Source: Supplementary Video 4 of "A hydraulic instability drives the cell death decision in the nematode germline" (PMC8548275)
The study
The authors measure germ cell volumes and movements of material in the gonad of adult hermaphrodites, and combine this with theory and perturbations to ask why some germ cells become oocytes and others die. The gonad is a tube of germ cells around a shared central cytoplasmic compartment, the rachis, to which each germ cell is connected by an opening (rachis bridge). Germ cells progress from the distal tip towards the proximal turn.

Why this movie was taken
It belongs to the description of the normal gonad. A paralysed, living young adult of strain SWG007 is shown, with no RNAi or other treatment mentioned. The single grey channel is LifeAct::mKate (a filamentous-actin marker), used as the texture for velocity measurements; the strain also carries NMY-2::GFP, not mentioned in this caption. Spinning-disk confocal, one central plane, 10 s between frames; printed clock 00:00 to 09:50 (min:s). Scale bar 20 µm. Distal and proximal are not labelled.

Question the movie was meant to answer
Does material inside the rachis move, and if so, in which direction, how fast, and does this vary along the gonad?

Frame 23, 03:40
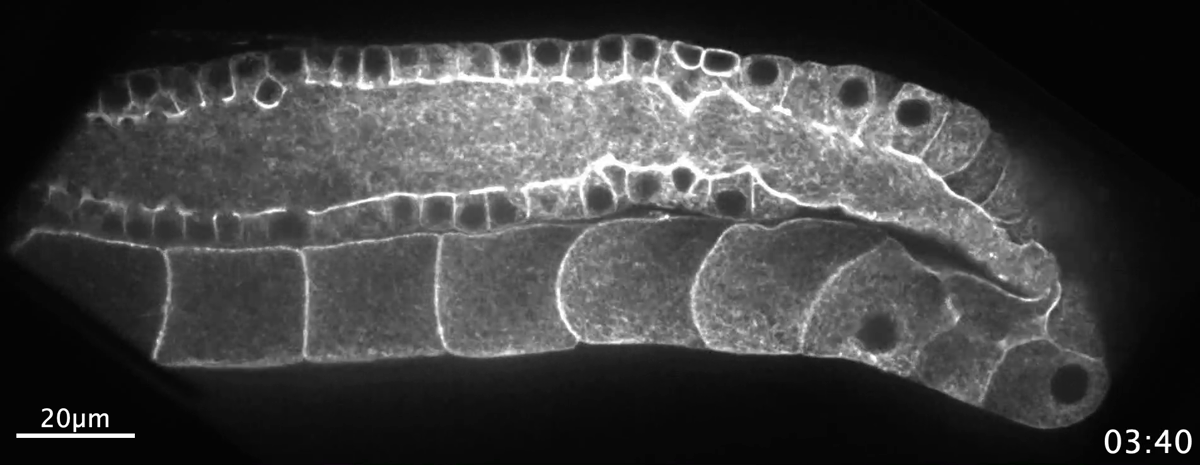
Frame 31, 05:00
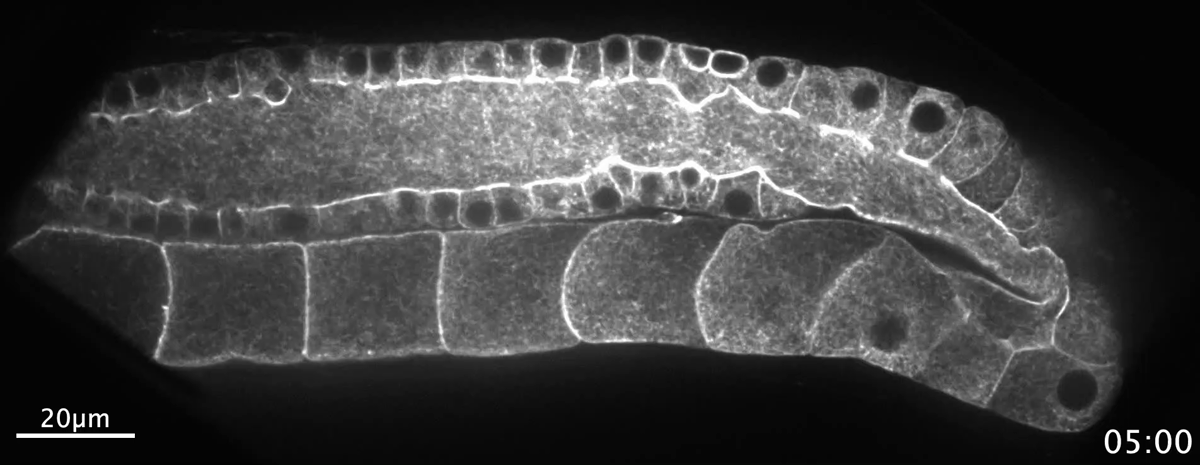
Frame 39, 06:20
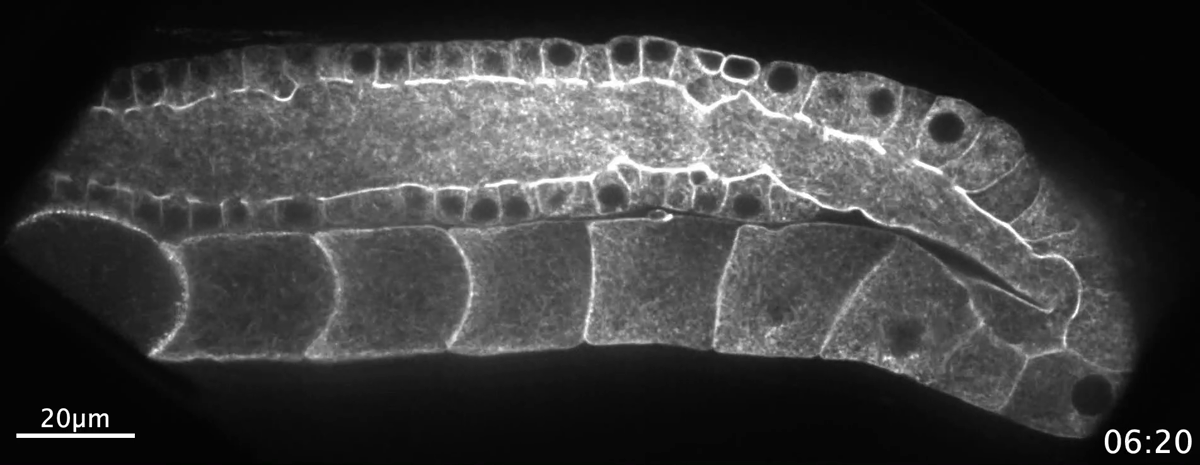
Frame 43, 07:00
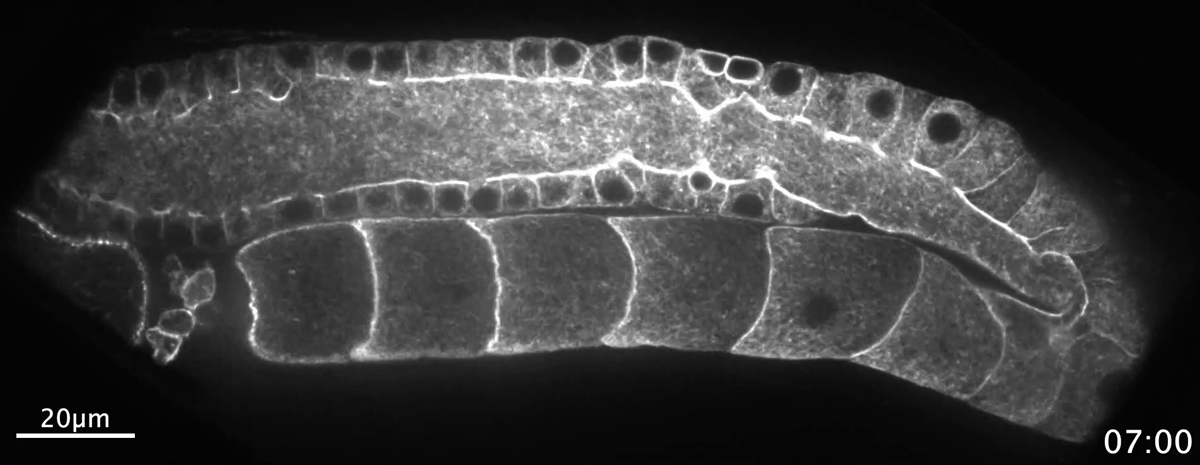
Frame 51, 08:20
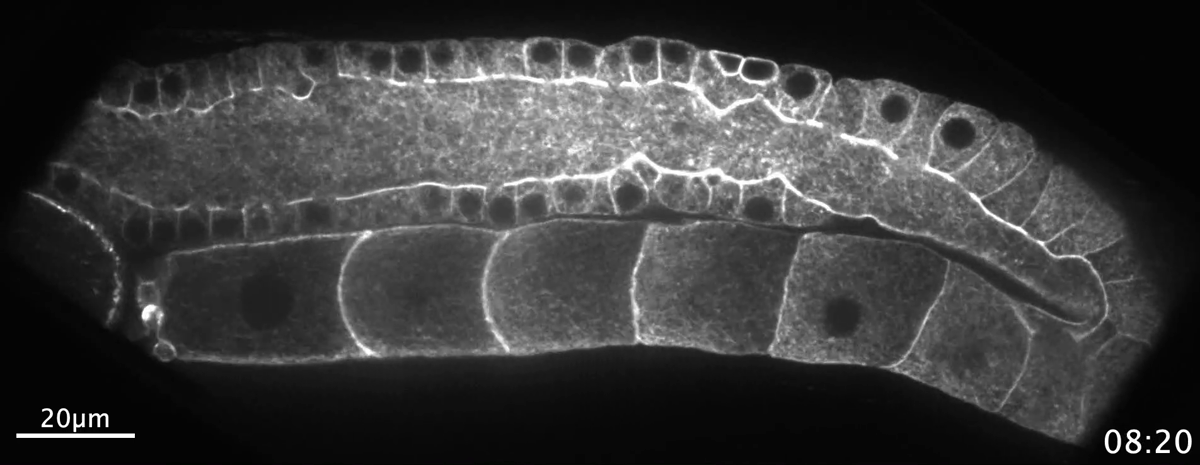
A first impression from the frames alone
A small rachis-attached germ cell profile becomes smaller over about six minutes. Seen in frames: at 03:40 a round profile with a strong actin rim hangs from the rachis lining among larger cells. By eye it is about 3.5-4 µm across. It fluctuates until about 07:00, then gets smaller through 07:50 and 09:10 to about 2 µm or less by 09:50, while a neighbouring nucleated cell keeps its size. It stays against the lining, unlike the two ringed outer-row cells. Inference: it may be a small germ cell or bridge neck losing volume into the rachis, next to cells that do not shrink. That is exactly the divergence of fates the study asks about. The fluctuation before 07:00 and known plane shifts make an oblique section drifting out of focus a serious alternative.

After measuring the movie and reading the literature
Apparent germ cell shrinkage, probably changing image plane
One small dark profile in a worm gonad looks as if it shrinks over six minutes, but its outline grows back several times within ten seconds, mostly when the rest of the picture also changes abruptly, so this single-plane movie does not show that a cell lost volume.

In the nematode gonad some germ cells lose their cytoplasm and die while neighbours grow. The first reader proposed that one small profile hanging from the rachis lining was losing volume over six minutes. What would decide this, a 3D volume, cannot be obtained from this single-plane file, and a test for return to an earlier plane succeeded for only 1 of 4 jumps.

The one profile is there, dark like the neighbouring nuclei, rimmed by actin, and carried along with the tissue. Its diameter is 3.8 µm at frame 23 and 1.6 µm at frame 60. The end points are right; the course is not a decline. The area jumps up in six single 10-s steps, four of them inside the reader's window, and drains in between. At frame 23 it doubles, from 5.4 to 11.2 µm². The reader began at this peak; the same object was 5-8 µm² in frames 7-22 and not resolved in frames 1-6.

A doubling within ten seconds is not plausible as cell growth (inference). Four of the six jumps, at 18, 23, 43 and 55, coincide with 4 of the 5 largest changes in a distal cell row far from the profile. The timing match is not reproduced by shifting the jumps in time in three upper-row regions. Nuclei beside the profile also come into and go out of view. The Methods kept only the central-most of planes 2 µm apart, and a shift of 1.7 µm through a 1.9 µm sphere would suffice (inference).

Evidence on the other side: jumps 9 and 29 are unremarkable distally; the distal lower row reacts strongly only at 43; jumps 29, 43 and 55 do not restore an earlier view; and peaks still fall from 11.2 to 3.2 µm². Tissue rolling, especially during ovulation, probably adds to focus change. Small true loss cannot be excluded. The reader's control, a neighbour of constant size, is weak because a larger nucleus cut near its middle hardly changes for such a shift (inference).

The biology invoked is known. The source paper shows small and shrinking cells by 3D volumes and pumping. A tracking study places the start of shrinkage one to two hours before the corpse. No comparable rapid collapse was seen in sampled frames of three other movies, which cannot test it strictly.

Verdict: real small object, apparent shrinkage most likely from a changing section; the claim of volume loss is not supported.

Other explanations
1. Local tissue rolling or deformation, including during ovulation (frames about 39-50), turns the object out of plane (about 12% as main cause; likely contributor). For: failed return test for 43 and 55, lower-row correlation falls at 40-51. Against: steps 18 and 23 precede ovulation and are image-wide. Also a section artefact, not shrinkage.
2. Real volume loss into the rachis under plane jumps (about 10%). For: net decline over successive peaks; return test does not show that the same plane is revisited; such small cells exist in the paper. Against: a 10-s doubling at frame 23 cannot be volume change; published shrinkage starts 1-2 h before a corpse; most volumes after 15 min of FLUCS are within about 30-40% of the start. Untested here: 3D volume, bridge size, later fate.
3. Bridge or neck seen obliquely (about 3%). For: abuts the lining. Against: interior is nucleus-like dark (73 vs 52-67 and 75 in neighbouring nuclei).
4. Segmentation noise: rejected for the large steps, which are visible by eye; small contour spurs at 7, 59, 60.

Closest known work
Nearest, opened by keyword passages: PMC11376560 (PLoS Biol 2024). Same: germ cells fated to die shrink and constrict their rachis bridge. Differs: tracked basal and bridge areas, known fate, shrinkage beginning 1-2 h before the corpse; here one profile, six minutes, one plane, no fate.
PMC8548275 (source, opened): same tissue and question, with 3D volumes and FLUCS; does not report this profile.
PMC6224597 and PMC6053125: search openings only, not opened; background.
Left as new: nothing supported.

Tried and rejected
Trackers of neighbouring nuclei leaked into adjoining dark areas (right nucleus), so their absolute areas carry no conclusion except for the left nucleus. An automatic nucleus count per transition failed (too few blobs, then an error) and gives no evidence either way. The plane-return test mostly failed. Brightness-area correlations from frame 23 (nucleus below 0.61, left -0.40; frame-to-frame 0.23 not significant and -0.55) are indicative only because frames are autocorrelated; the Mann-Whitney p of 1.3e-5 was supplemented with circular shifts.

